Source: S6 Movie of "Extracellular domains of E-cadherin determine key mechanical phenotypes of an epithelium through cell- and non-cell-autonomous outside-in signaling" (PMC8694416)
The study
The authors express normal, chimeric or mutant E-cadherin, a cell-cell adhesion protein, in S180 cells, which naturally lack cadherins. They measure cell separation forces, cortical tension, sheet stretching and migration.

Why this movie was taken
It tests one E-cadherin mutant in the sheet-stretching assay. S180 cells stably express full-length E-cadherin with the K14E mutation, which prevents the X-dimer, a binding intermediate between cadherins. Cells are grown to near confluence in a 1 mm wide channel with a central 0.5 mm constriction. Dispase, an enzyme, is added over the middle region to cut cell-substrate bonds, so that tension made by the cells is carried by cell-cell junctions; the sheet stays attached at both ends of the channel's long axis. Single transmitted-light view, no fluorescent marker shown. The methods give a 20x objective and 1 image per minute for 45 min to 1 h, beginning around dispase addition; the exact start here is not stated. No clock or scale bar is visible in the frames supplied.

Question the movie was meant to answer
How does a sheet of cells whose E-cadherin cannot form X-dimers behave, in overall shape, cohesion and cell arrangement, when its attachment to the substrate is cut?

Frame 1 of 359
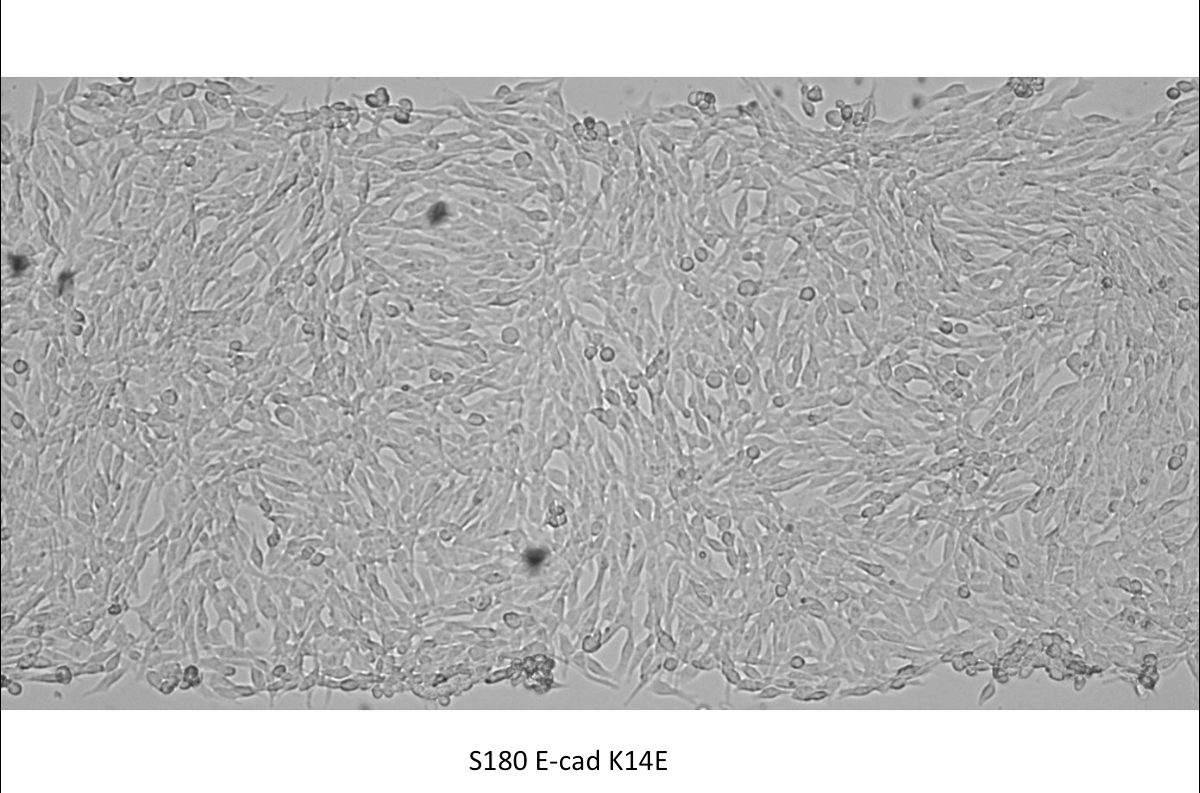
These are S180 sarcoma cells, which lack cadherins of their own and here depend on introduced E-cadherin K14E to build cadherin junctions. Normally, E-cadherins on facing cells pair first as an X-dimer and then swap N-terminal strands into the mature bond, while catenins tie their tails to contractile actomyosin. In other work, K14E protein still forms strand-swapped dimers, although X-dimer mutations prevented adhesion in cell models (PMC9491697), and single K14E bonds unbind at forces similar to wild type (PMC9371698). So the missing step probably matters more for making and releasing bonds than for their final strength. An adherent cell balances its actomyosin pull largely through integrins on the matrix. Dispase digests matrix proteins such as fibronectin, so the load should shift to the junctions, and the test is whether these can carry it and let cells rearrange.

At this point the cells still hold the substrate: they are flat, spindle-shaped and drawn out, and the sheet spans the channel with ragged margins where single cells extend pointed processes. Neighbours align in patches whose directions differ, so no common tension axis is evident. Small gaps between cells show that contact is incomplete, more fibroblast-like than a tight epithelium. Scattered round cells are probably dividing or weakly attached, and clumps of round cells sit along the margins. No retraction is visible, so dispase has either not been added or not yet acted appreciably.

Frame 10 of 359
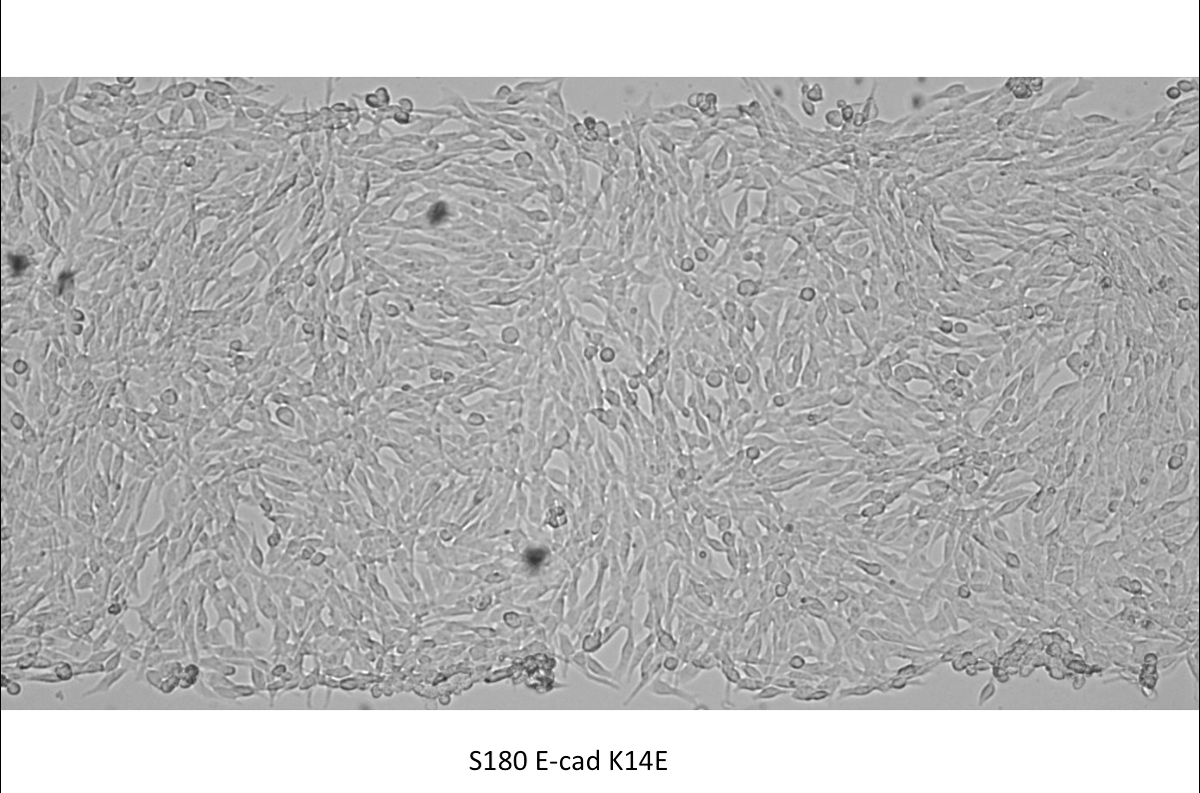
The sheet still holds its substrate, and its tension remains balanced mainly through cell-matrix adhesions. The spindle cells keep their length and patchwork alignment, the gaps between them neither open nor close, and the fine processes at the free margins stay anchored. If the adhesions had been cut, contractile cells should shorten and the margins draw inward, and neither is seen.

Mainly the round cells piled along the margins shift: a few clumps change outline in a single small step while the spread cells beside them stay almost in place. That suggests these cells are tethered to neighbours rather than spread on the matrix, so they probably rock in moving medium, perhaps from dispase being added, though their own activity could also do this. The real time covered is probably about a minute, since only one new recorded image appears here. This stillness therefore says nothing yet about how strong the K14E junctions are.

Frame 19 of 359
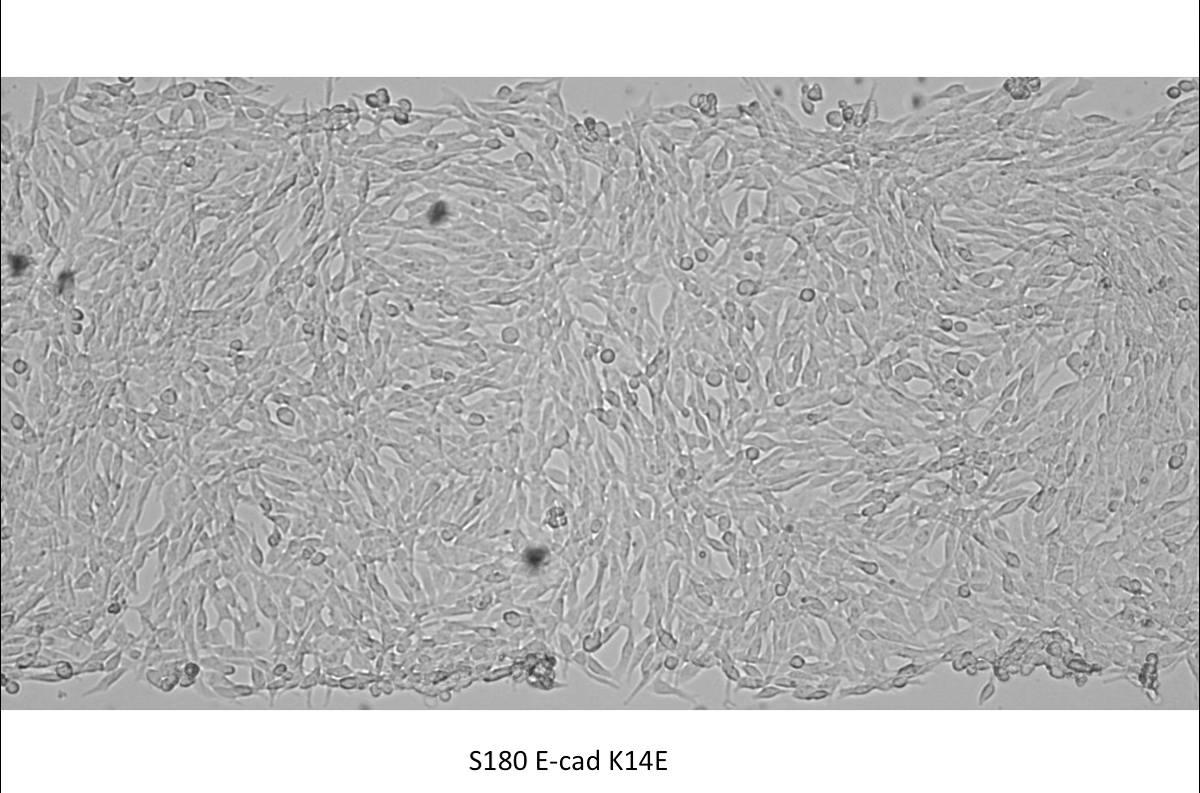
The sheet is still anchored, and the K14E junctions have not visibly been asked to carry its load. Spindle cells keep their length and patchwork orientation. The gaps between neighbours keep their outlines, and the pointed processes along the free margins stay planted. Even the loosely held round cells stay essentially in place, apart from slight changes of outline in one or two marginal clumps, so the earlier shift does not continue as a drift or a peeling edge.

If dispase is already present, it has probably not yet digested enough matrix to release the integrin contacts. Cells typically hold on until enough contacts fail, then shorten under their own actomyosin pull, so a lag is expected. The alternative, that the cells are detached but generate little tension, is less likely while they remain this flat and drawn out.

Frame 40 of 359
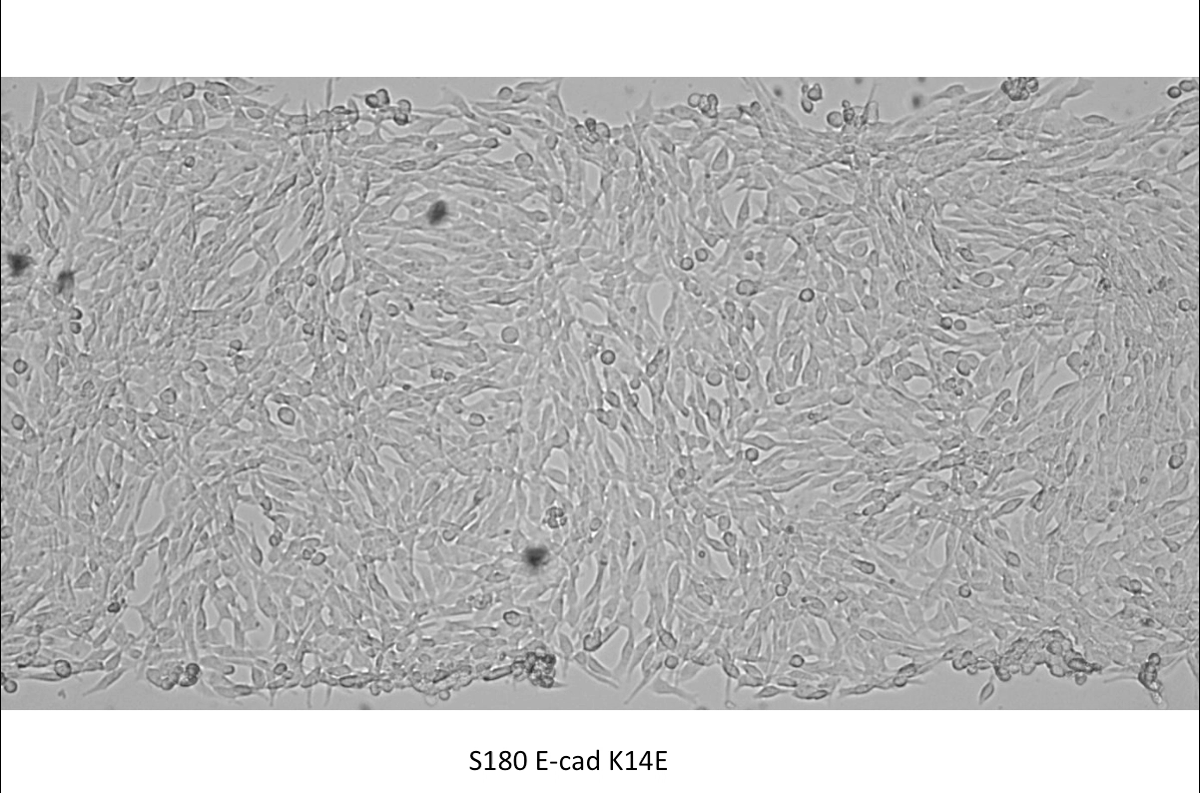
Most of the sheet still grips its substrate, so its tension probably still runs mainly into the matrix rather than through the K14E junctions. Spread cells keep their neighbours, and the pointed processes at both free margins remain planted. The first sign of change lies inside the layer: some openings between cells begin to widen, including one near the free margin beside the neck, and their summed area rises by about 40%, though it stays near 0.3% of the sheet. Cells beside these openings have probably begun to shorten or draw in processes as some matrix contacts weaken, before any margin retracts.

Only one new image is recorded here, so this is about a minute of real time. Such a small change could still be ordinary motility, because this movie has no untreated sheet for comparison. The absence of visible neighbour exchange cannot be credited to slow K14E bond turnover, because anchored, crowded cells would also move little in a minute.

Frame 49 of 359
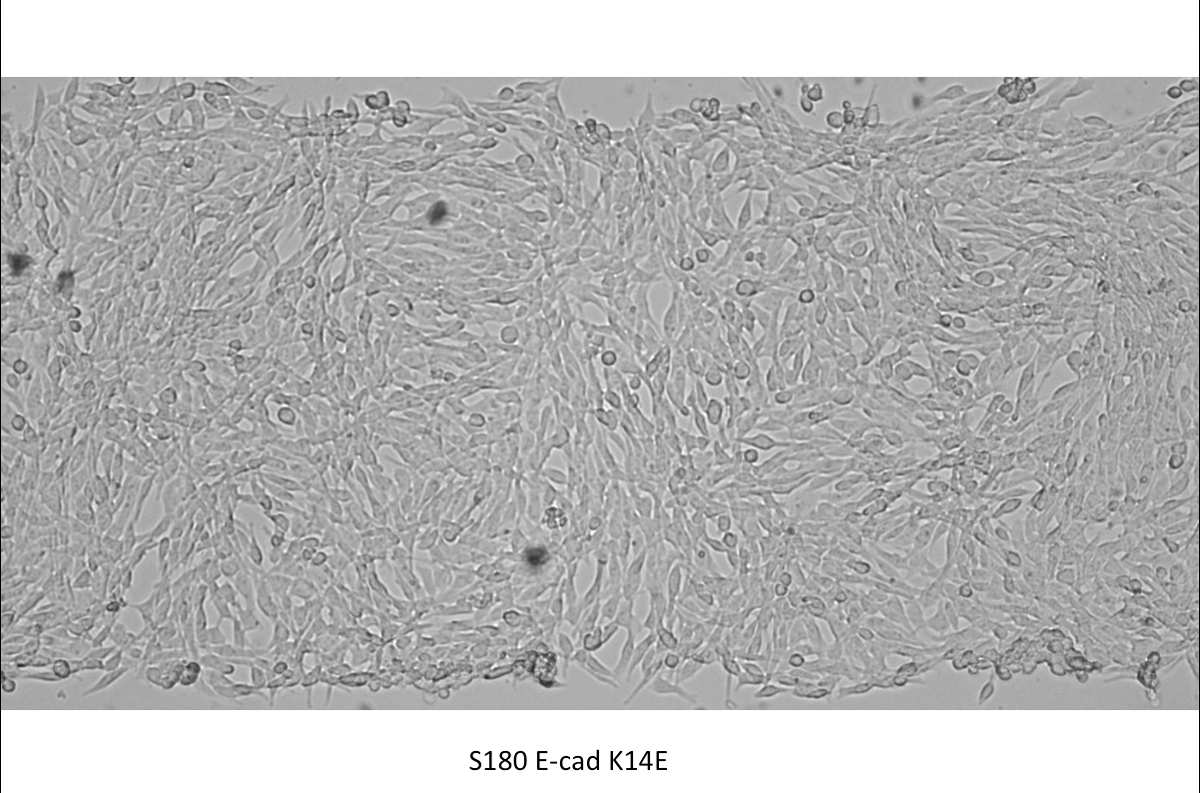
Cells are beginning to lose their grip inside the sheet while its margins still largely hold. Openings between spread cells widen and new ones appear, so their summed area rises by about two thirds to 0.5% of the sheet, and cells just inside one margin creep inward by around a pixel. Marginal processes mostly stay planted and the patchwork orientation is kept, so integrin contacts probably still balance most of the actomyosin pull. The likely cause is patchy matrix digestion: a cell that loses some contacts shortens until its neighbours and remaining contacts stop it, which puts the first load on K14E junctions.

Widening gaps could also mean that junctions part, but the openings stay small and cells remain joined around them, so shortening of incompletely joined cells is the simpler reading. The loosely held round cells also shift in several marginal clumps, yet stay attached, which is a weak test because they bear little tension. This is one recorded step, about a minute.

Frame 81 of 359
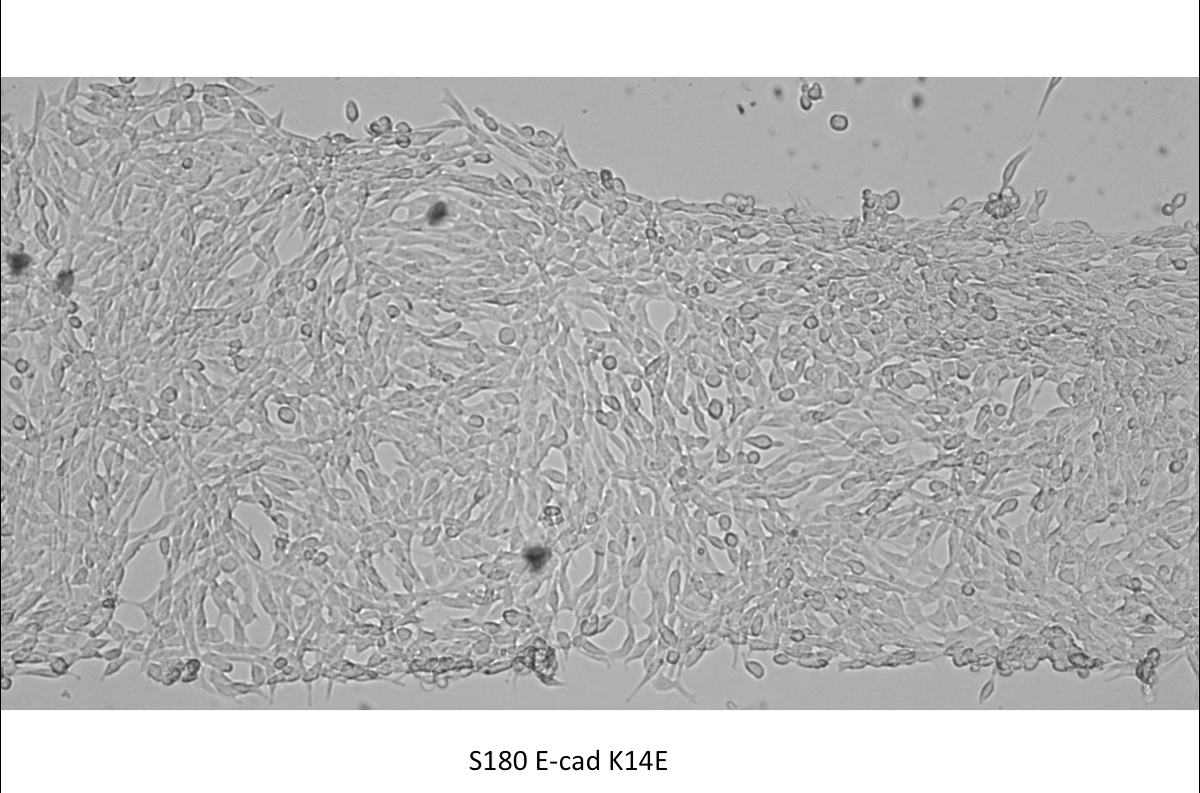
Dispase has probably now cut enough matrix contacts along one margin for actomyosin tension to win, so load passes to the K14E junctions. Small notches open first. Then, one recorded image later, a long stretch of this margin has retracted by roughly a fifth of the sheet's width. Contacts may have failed together and released stored tension, but at one image per minute a steady pull would look the same.

The retracting cells stay together: they shorten, pack more densely and form a smoother edge, with many turning along the channel axis. That alignment fits tension held between the anchored ends, though lateral collapse could also turn cells passively. In the part still attached, cells do the opposite, drawing apart around openings whose summed area reaches almost 1% of the sheet, as expected if weakened cells shorten while their neighbours still hold. Some clumps ride inward with the edge, supporting tethering to neighbours, while a few cells remain behind, so cohesion is not complete. The opposite margin draws in only slightly, so release is patchy. X-dimer loss evidently does not prevent collective load-bearing, although residual matrix could help hold cells together.

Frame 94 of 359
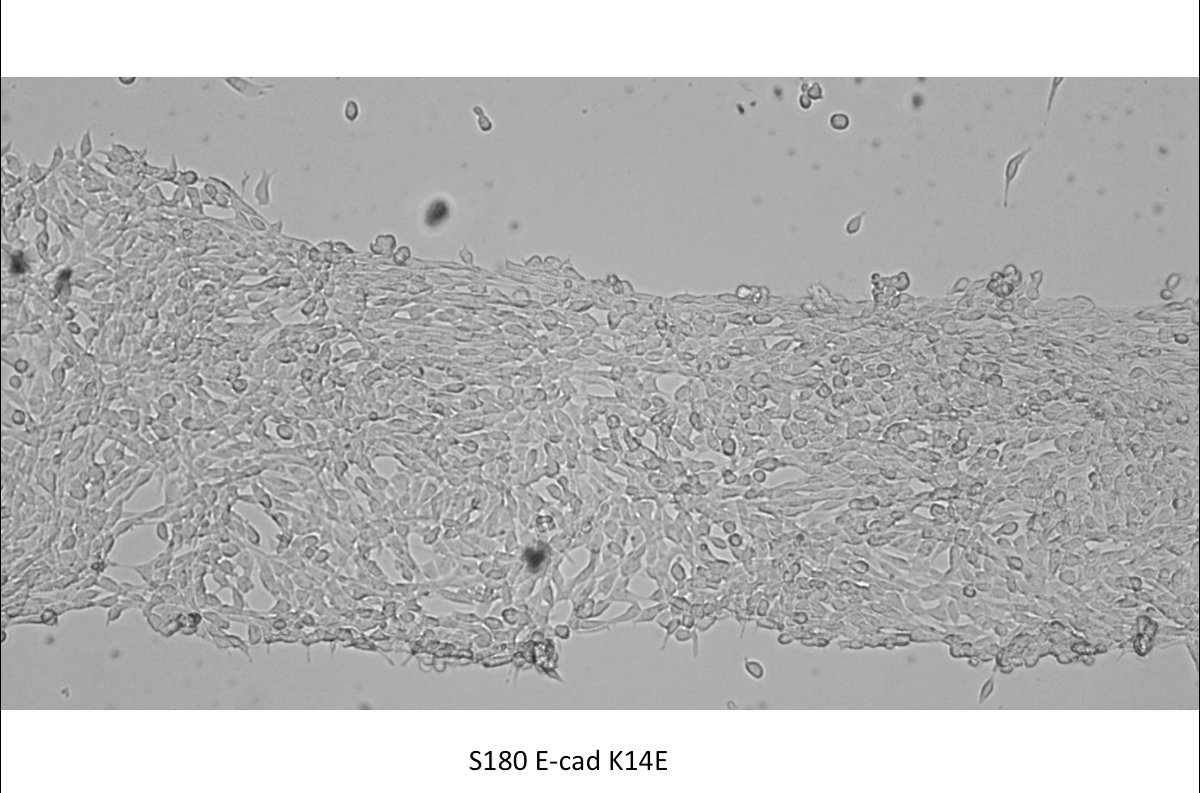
Detachment now spreads along the first margin into the stretch that had remained spread, handing more of the sheet's actomyosin tension to K14E junctions. This margin moves inward as a continuous, smoother edge, while the opposite one draws in less, narrowing the sheet by another fifth at both ends of the view and by nearly 30% at the neck. Displacement fades toward the opposite side, where some cells stay elongated around open gaps, probably on undigested matrix.

Near the moving edge, cells become shorter and denser and lie more along the channel, as expected if lateral anchorage is lost while the ends still hold. Marginal clumps are carried along and no tear opens, but several single cells stay behind, perhaps because their substrate bonds outlasted their junctions. Compaction and cell shape change can explain most of this narrowing, so it does not demonstrate neighbour exchange. All of it happens between two successive images, about a minute.

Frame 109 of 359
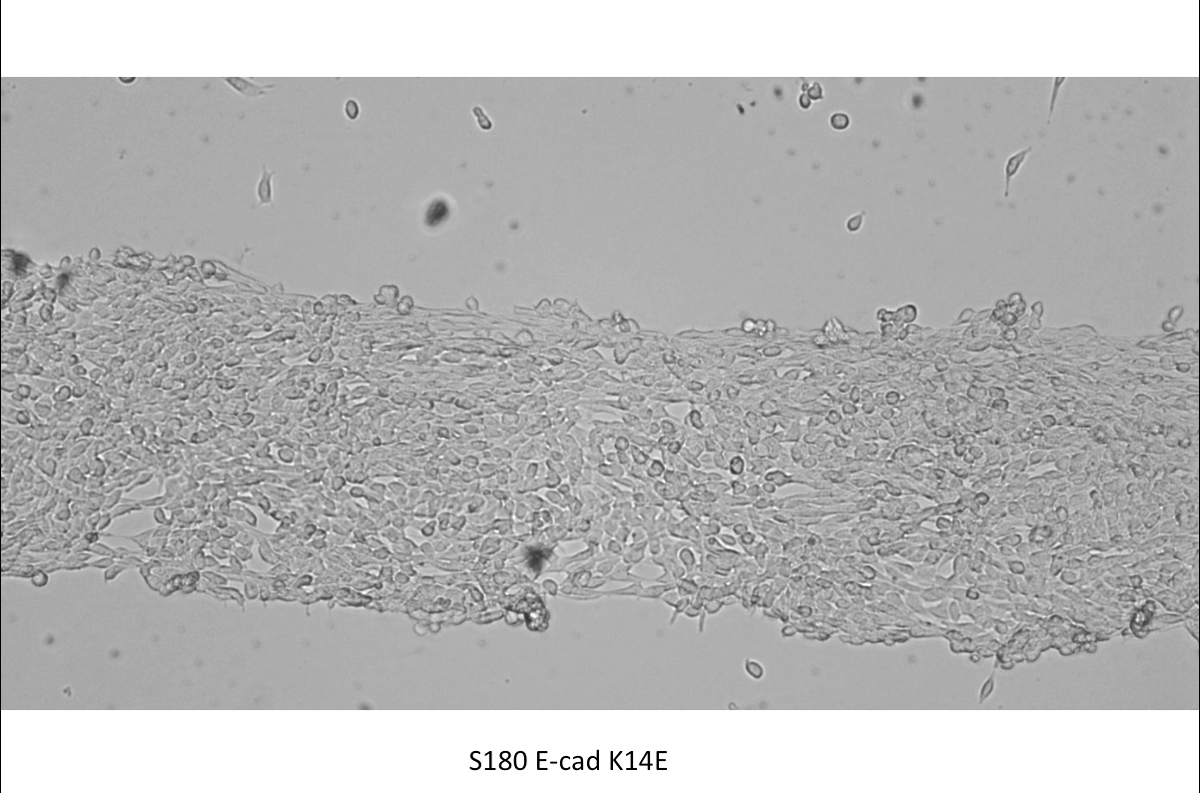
Both flanks of the sheet now let go, so the wide, still-spread end gives up most of its lateral anchorage and more of its actomyosin tension passes to the K14E junctions. This end loses about 30% of its width, the middle about a fifth and the far end about a tenth, since its late flank barely moves and probably still holds matrix. The pointed marginal cells pull in and shorten, and the gaps earlier attributed to undigested matrix shrink or close.

The junctions carry this without a visible tear; a lone cell stays behind outside the margin. Recognisable cells and gaps mostly shift across the channel with little movement along it, as expected while the ends hold. Their order is largely kept, favouring compaction and cell shortening over neighbour exchange, though too few cells can be followed to exclude it. The change again arrives in one recorded image, so its course within that minute is unseen.

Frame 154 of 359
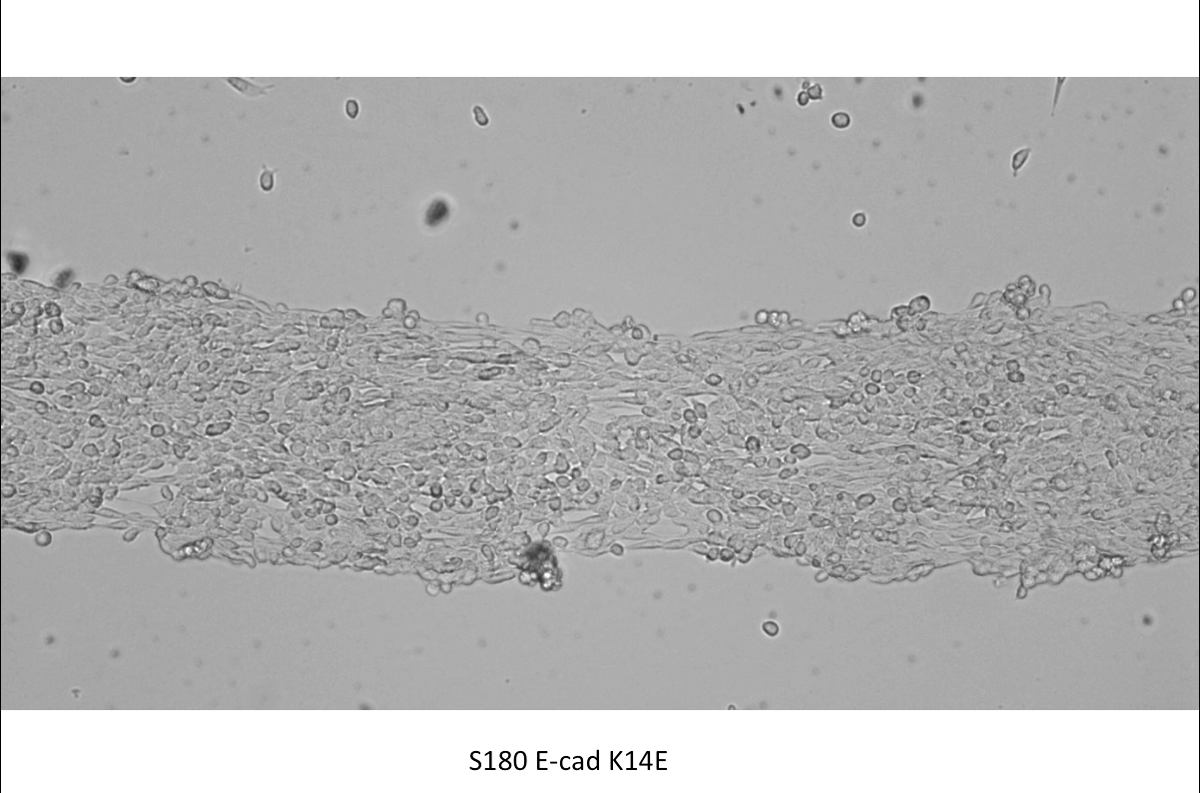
The flank that probably still held matrix at the far end now releases, so both sides carry little lateral anchorage. Most of its retraction comes in one late step, but the opposite margin, which had first crept inward, swings back outward about two thirds as far. That step therefore mainly shifts the sheet sideways and narrows this end by only about 8%, which suggests residual adhesion had pulled the sheet to one side and tension between the held ends is now recentring it. Over the whole interval every part of the sheet narrows by 16-19%.

K14E junctions survive this sudden load change without a visible tear. Gaps flatten, more cells appear rounded, and others line up along the channel. Several isolated cells also round up outside the sheet, supporting loss of matrix adhesion independent of junctional pull. A lone cell joined to the margin by a thin process loses its outlying position, perhaps reeled in. Compaction still explains the narrowing without neighbour exchange.

Playback holds each image for about fifteen frames, making this about three minutes.

